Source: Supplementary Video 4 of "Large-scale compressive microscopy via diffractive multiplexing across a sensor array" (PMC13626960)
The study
The authors build a microscope with 48 sensors and a diffractive element that overlaps 15 shifted copies of the sample, then compute one gap-free image. They test it on many freely moving C. elegans at once.

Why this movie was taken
It is the functional fluorescence test. Young adult hermaphrodites (strain INF418, myo-2p::GCaMP8f) express the calcium indicator GCaMP8f in the pharynx only (green, brighter when calcium rises). They crawl in an 8 mm × 8 mm microfluidic chip with a hexagonal array of pillars (200 µm wide, 300 µm centre to centre), in buffer without food, after 1 h in the chip. Static background, including the pillars, was subtracted. Frames are computed reconstructions, so faint residual signal may be artefact. Left: main view, close up at the start and wide field at the end, with numbered boxes on tracked worms. Right: numbered crops of up to 12 tracked worms, border colours matching the boxes; some positions are blank white. Recorded at 120 frames per second for about 15 s; clock printed. No scale bar.

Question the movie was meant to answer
Can individual moving worms be followed, and does pharyngeal calcium fluorescence change over time in each?

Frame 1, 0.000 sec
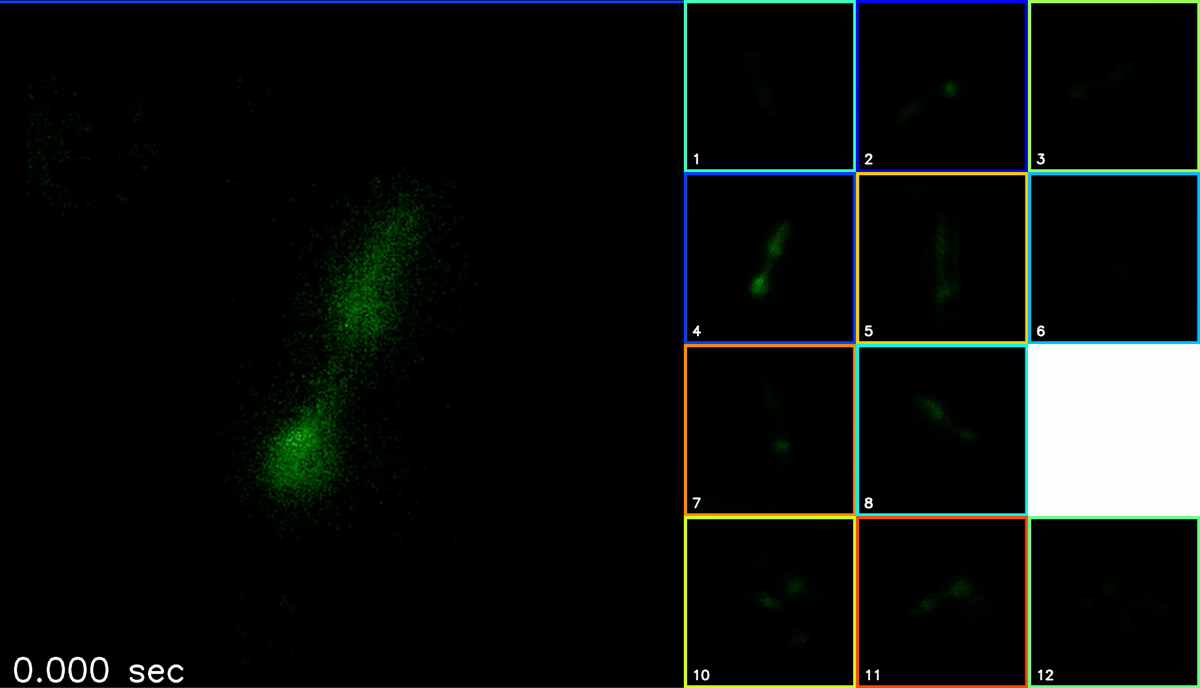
The system is the feeding pump of *C. elegans*, the pharynx, a muscular tube that draws in liquid, traps bacteria and grinds them. In worm 4, which the close-up appears to show, its anatomy is clear: the corpus tapers toward the mouth, the narrow isthmus follows, and the compact terminal bulb, which houses the grinder, lies toward the gut. The rest of the body is dark because myo-2 drives GCaMP8f only in pharyngeal muscle.

From other work, each pump is a muscle action potential, usually triggered by cholinergic MC neurons. L-type channels (EGL-19) admit calcium, the radial muscle contracts and the lumen opens; repolarization, sped by glutamatergic M3 neurons, closes it. Well-fed worms on bacteria pump about four to five times a second, but without food pumping becomes slow and irregular. The movie asks whether such calcium changes can be followed in many crawling animals.

At this moment worm 4 is brightest, with its terminal bulb exceeding the corpus; worms 2 and 7 also show one brighter, compact end, while worm 6 is almost dark. These differences may reflect calcium, but also indicator level, focus or reconstruction, so one frame cannot tell who is pumping. Only changes within each worm can.

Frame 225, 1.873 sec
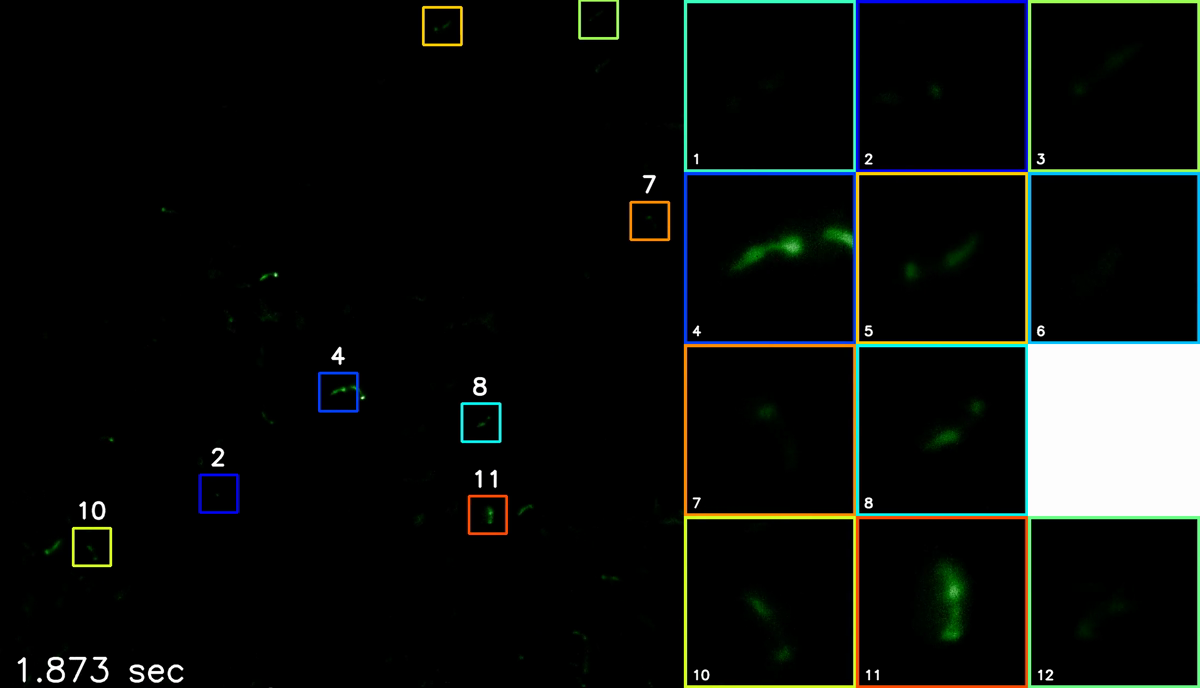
Each pharynx leaves an initial quiet phase and starts to pump, at its own moment and rate. None fires in the first 0.2 s. Worm 10 then pumps at about 0.3 s, worms 2, 3 and 5 at 0.4-0.5 s, worms 4 and 12 at 0.6 s, and worms 1, 7, 8 and 11 only at 0.85-0.95 s. About 35 discrete calcium transients follow in eleven tracked animals, each lasting roughly 0.2 s with corpus and terminal bulb brightening and fading together. That time course fits one muscle action potential per transient, and in other work counts of such GCaMP8f peaks matched pumping counted by eye (PMC11457936).

Worm 4 fires at about 0.6, 1.0, 1.3 and 1.7 s. Worm 11 repeats about every quarter of a second from 0.9 s without fully returning to rest, so one contraction begins before calcium from the last has cleared. Worm 5 pumps at 0.45 and 0.8 s, then gives a close pair at 1.3 and 1.5 s. Worm 6 remains nearly dark. The staggered timing argues against a shared change in illumination, and the transients repeat while heads swing, so tilt alone cannot produce them.

By 1.873 s a neighbour's pharynx lies beside worm 4, so its light could contaminate worm 4's signal.

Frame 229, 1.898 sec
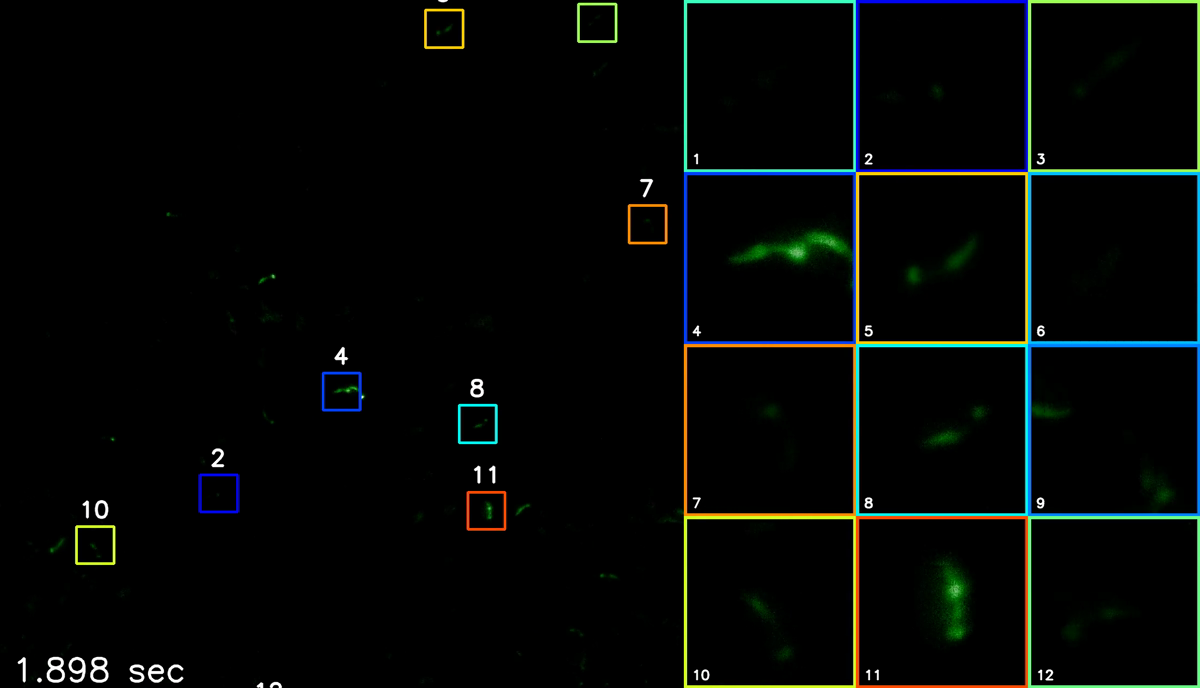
Different pharynges are caught at different phases of a pump in these 25 ms. Worm 5's calcium is still rising: its elongated corpus and compact terminal bulb brighten by about a quarter, on the upstroke of a new pump. Worm 11 is near the crest of one, while worms 7 and 10 are dimming as calcium clears. Worms 2, 3 and 6 show no event. From other work, a pump's action potential usually lasts on the order of 100 ms or more, so this interval samples only a slice of each one and no pump can run its full course.

Worm 4 and its neighbour come together until the neighbour's pharynx appears to join worm 4's terminal bulb. The bright junction probably adds light from both, so it is not evidence of calcium entry there.

Worm 9's view now opens, showing two dim signals near its edges. That reflects tracking, not a pharynx switching on.

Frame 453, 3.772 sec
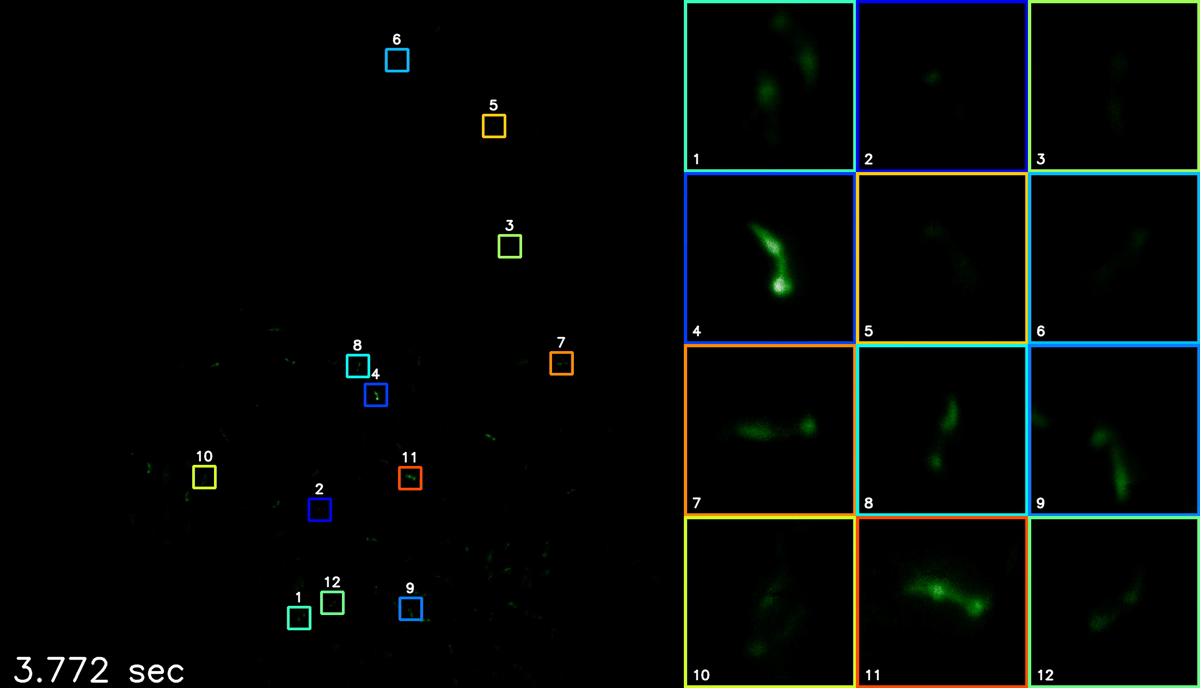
Worm 4's pharynx pumps in a fast, regular train. Its calcium peaks at about 2.35, 2.6, 2.9, 3.2, 3.4 and 3.65 s, close to four pumps a second, a rate typical of fed worms although no food is present. Calcium does not fully clear between these pumps, so the pharynx stays bright while each new action potential adds a peak. The posterior corpus and terminal bulb brighten together and the isthmus between them shows clearly, consistent with excitation spreading through electrically coupled muscle. A neighbour crosses the view but lies apart from worm 4 at the later peaks, so overlap cannot explain them.

The other pharynges pump more sparsely, each on its own schedule, and the tracked animals together average a little over two pumps per worm per second. Worm 11 pauses around 2.2-2.4 s, then gives pairs at 2.7 and 2.8 s and at 3.3 and 3.5 s. Worm 5 also fires in pairs, at 2.9 and 3.0 s and at 3.5 and 3.65 s, although these are faint. Worm 2 pumps at 2.3 and 2.6 s and again at 3.2 and 3.4 s. Worm 3 fires singly at 2.4, 2.9 and 3.4 s. In other work, feeding comes as bursts of fast pumping separated by pauses (PMC5296638), and worm 4's train beside its slower neighbours fits that picture.

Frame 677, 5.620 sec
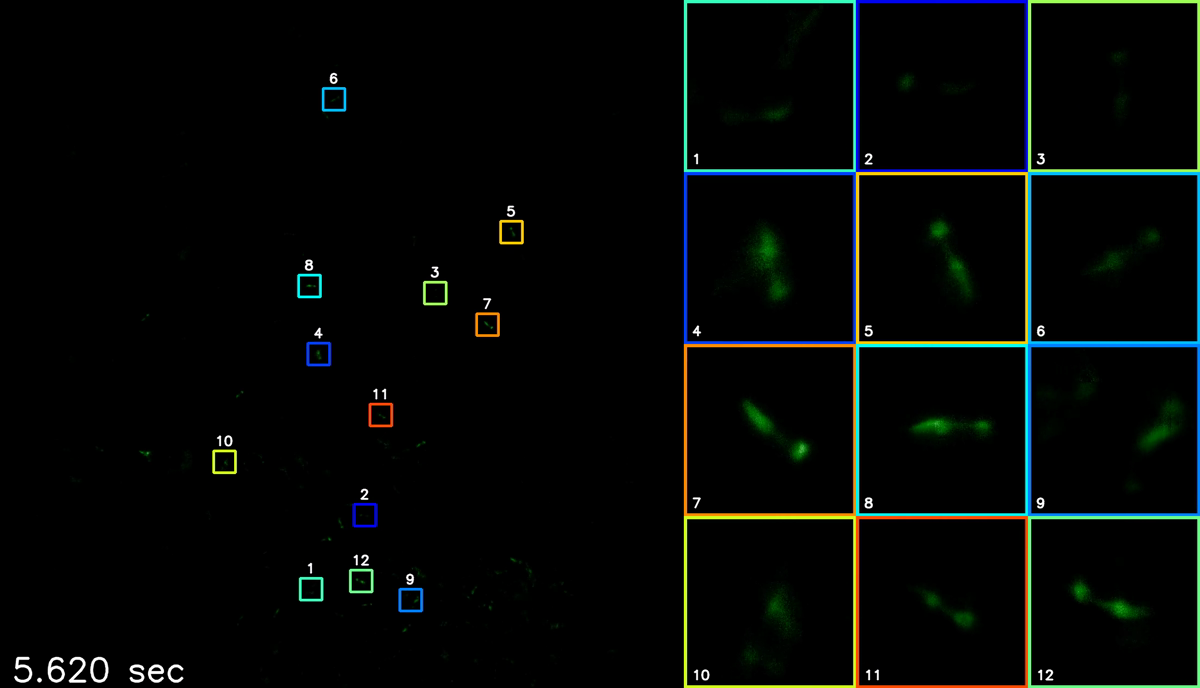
Pumping stays vigorous, still a little over two pumps per worm per second, and many pharynges now fire in close pairs. Worm 5's corpus and terminal bulb flash together at 4.35 and 4.5 s, at 4.95 and 5.15 s, and at 5.5 and 5.65 s. The two pumps of each pair are about 0.2 s apart and a pause of 0.3-0.5 s follows. Worm 8 does much the same at 4.2 and 4.4 s and at 4.9 and 5.1 s. Worm 12 pumps once at 4.1 s, rests almost dark for nearly a second, and then pumps at 5.0, 5.3 and 5.6 s. Worm 11 fires five times between 3.9 and 5.2 s.

Worm 4's fast train breaks up. It pumps at 3.9, 4.3, 4.55, 4.85 and 5.3 s, with gaps lengthening to 0.4 s, and by 5.6 s its pharynx is blurred and only weakly brighter, so a last pump there is doubtful. Worm 6, almost dark at first, now shows small repeated transients; its weak light did not mean that it was silent.

The heads also reorient strongly, probably through swimming-like bending in buffer. Neighbouring pharynges enter the views of worms 2, 9 and 10, so their counts are less secure.

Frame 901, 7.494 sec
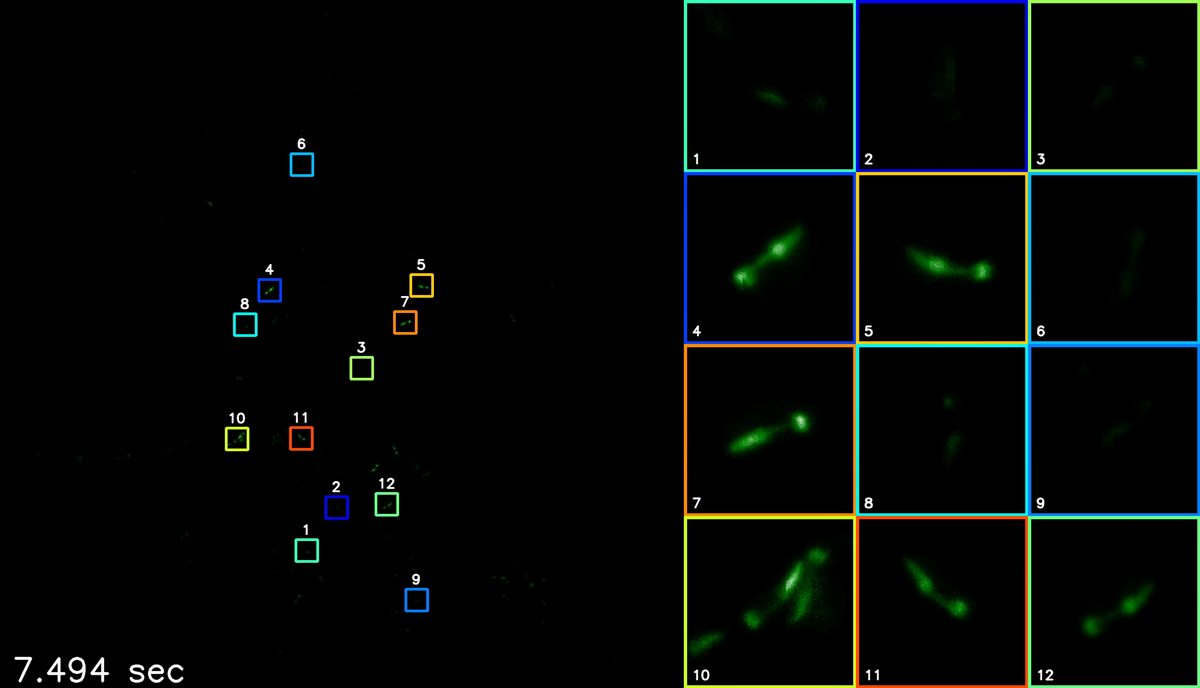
Worm 11's pharynx fires three pairs of pumps, at about 5.75 and 5.95 s, 6.4 and 6.6 s, and 6.9 and 7.2 s. Within a pair the action potentials follow each other by 0.2-0.3 s, so calcium falls only partway; between pairs it drops further. The posterior corpus and terminal bulb brighten together in each pump, as expected when one excitation reaches both pumping regions. The head swings through more than a right angle across the first two pairs and the peaks occur at clearly different orientations, so tilt or focus cannot be the source of this rhythm.

Other animals keep different schedules. Worm 4 is nearly silent from 5.7 to 7.0 s and then pumps at 7.2 s, a pause followed by renewed pumping. Worm 5 pumps in pairs at 6.3 and 6.5 s and at 7.3 and 7.5 s. Worm 7 pumps at 5.8, 6.15, 6.7, 6.9 and 7.5 s, the last at an orientation close to the dim state just before it. Worm 1 gives one of its strongest pumps at 7.0 s; an earlier, brighter signal near 6.4 s includes a crossing pharynx. Worm 8 slows to single pumps at 5.8, 6.2 and 7.1 s, and worm 9 pumps at 6.05, 6.2 and 6.8 s and then fades.

Worm 10's view contains overlapping pharynges, so its signal is unreliable. Overall the rate begins to ease, to about two pumps per worm per second.

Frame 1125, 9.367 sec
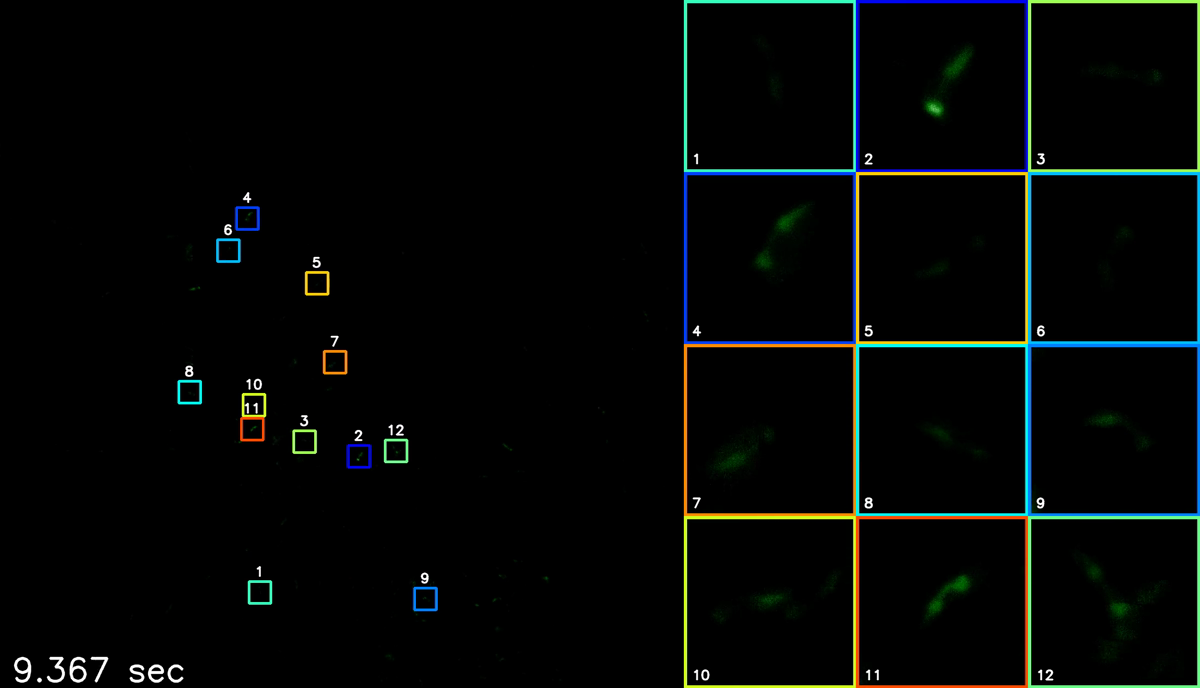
Pumping becomes sparser as pauses lengthen, falling to about 1.4 pumps per worm per second. Individual pumps remain as strong and brief as before, so the pharynges are firing less often rather than contracting weakly. Worm 3 pumps twice, at 8.3 and 8.5 s, its corpus and terminal bulb fading between, and is otherwise quiet. Worm 2 gives a pair at 7.8 and 8.0 s, pauses for over a second, and resumes at 9.4 s. Worm 1 pumps strongly at 8.4 s, worm 8 at 8.7 s, worm 7 at 7.7, 8.1 and 8.5 s, and worm 9 in pairs at 7.9 and 8.1 s and at 8.9 and 9.1 s. Worms 5 and 11 each add a pair near 9 s.

Worm 4 pumps at 7.5 and 7.8 s and then falls quiet. Worm 6 fires three times, at about 8.6, 8.8 and 9.0 s. The first of these comes before its path meets worm 4's, and through the crossing the bright pumping pharynx and the faint quiet one remain distinct and separate again with the same labels. The bursts are therefore worm 6's own and a swap of identity is unlikely, although worm 6's light passes through worm 4's view near 8.9 s.

Worms 10 and 11 meet and worm 12's view gains overlapping signal, so those late signals are less secure. Worm 7's final blur suggests defocus.

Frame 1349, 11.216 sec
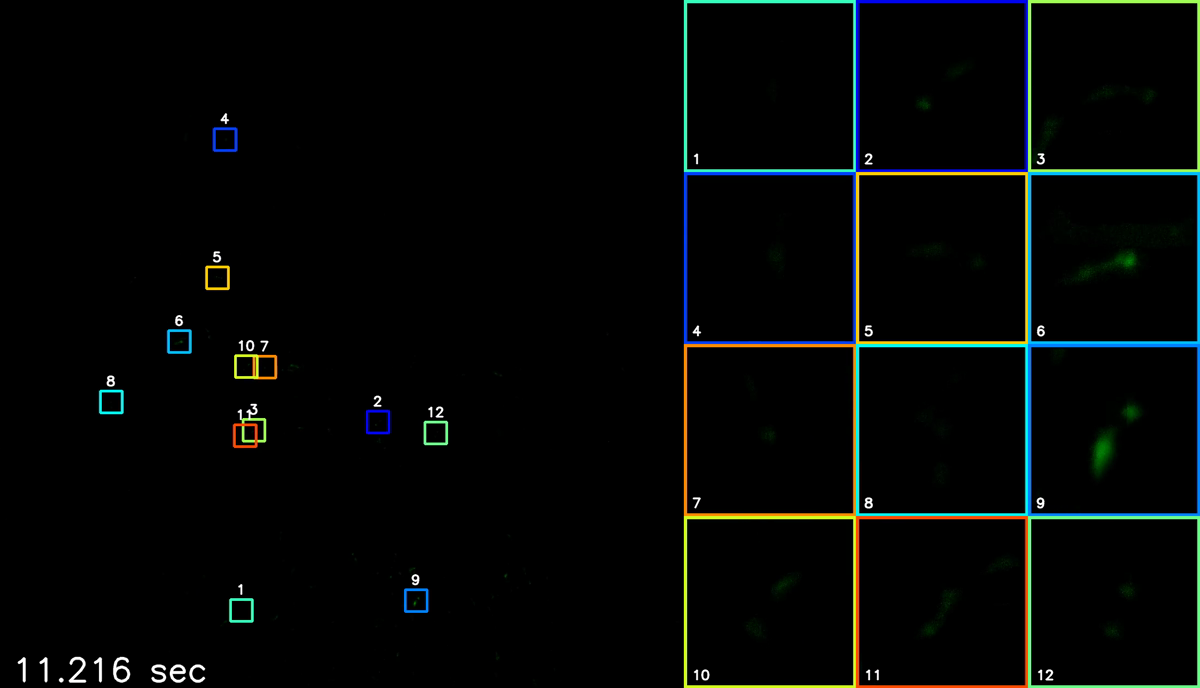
Pumping thins further, to about one pump per worm per second, and comes as isolated pumps or short bursts. Worm 3 pumps once, at 10.3 s, and its pharynx shows the order of excitation: the posterior corpus brightens first, the terminal bulb slightly later, and the bulb stays bright for about 40 ms after the corpus has begun to fade. That fits excitation passing from corpus to bulb through coupled muscle, with the bulb relaxing last. Worm 2's bulb likewise outlasts its corpus after its pumps at 9.5 and 10.9 s.

Worm 9 pumps at 9.8 s, goes nearly dark, and then gives a pair at 11.0 and 11.3 s, the second just rising at the end of this interval. Worm 5 fires pairs at 9.7 and 9.9 s and at 10.7 and 10.9 s. Worm 6 fires three times between 10.6 and 11.05 s, far from worm 4. Worms 7 and 11 each pump once, near 10.4 s, and worm 4 once, at 9.5 s.

From then on worm 4's pharynx grows almost too dim to see, so its silence may be a true pause or a signal too weak to report one. Worm 11's pharynx, by contrast, stays visible after its pump and is simply quiet. Worm 10's flares at 9.8 and 10.0 s contain overlapping pharynges, and tracks 3 and 11 now also overlap.

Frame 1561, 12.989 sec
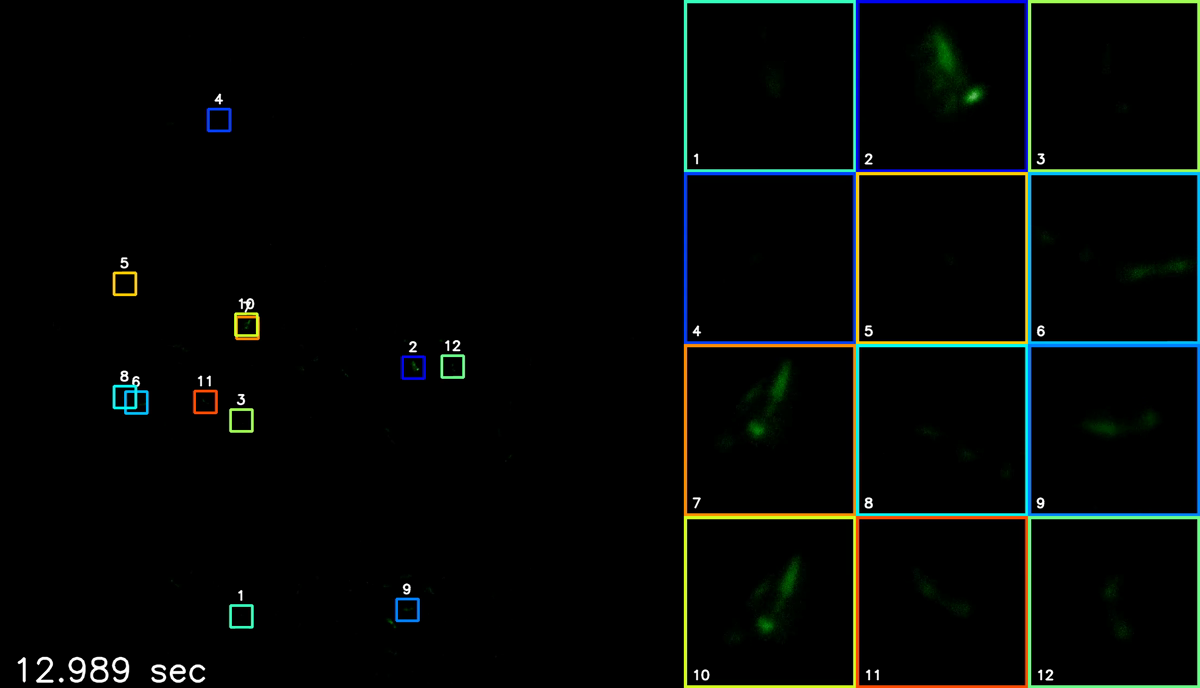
Worm 2's pharynx fires a pair of pumps, at about 12.1 and 12.3 s, and begins another at 13.0 s. Corpus and terminal bulb brighten together, dim partway between the paired pumps, brighten again, and are faint by 12.6 s. The pair spans a head turn of roughly a right angle, so a single favourable tilt is unlikely to explain it. Around the start of the next pump the corpus looks broad and patchy beside a compact bulb, suggesting head motion, defocus or a neighbour's light.

Worm 5 also fires a pair, at 12.2 and 12.4 s, and worm 3 a single pump at 12.1 s. Worm 9 pumps at 12.3 s and more strongly at 12.8 s. Worms 7 and 10 now share one view, so their matching pair at 11.8 and 12.0 s and their later rise at 13.0 s are one pharynx, not two synchronized animals; a second, fainter pharynx lies alongside.

Worms 11 and 12 remain faintly visible but show no clear pump, which is better evidence of a real pause than the near-darkness of worms 1 and 4. Overall, pumping has fallen to less than one pump per worm per second. Tracks 6 and 8 converge with other pharynges nearby, so a bright signal in worm 6's view near 12.5 s is ambiguous.

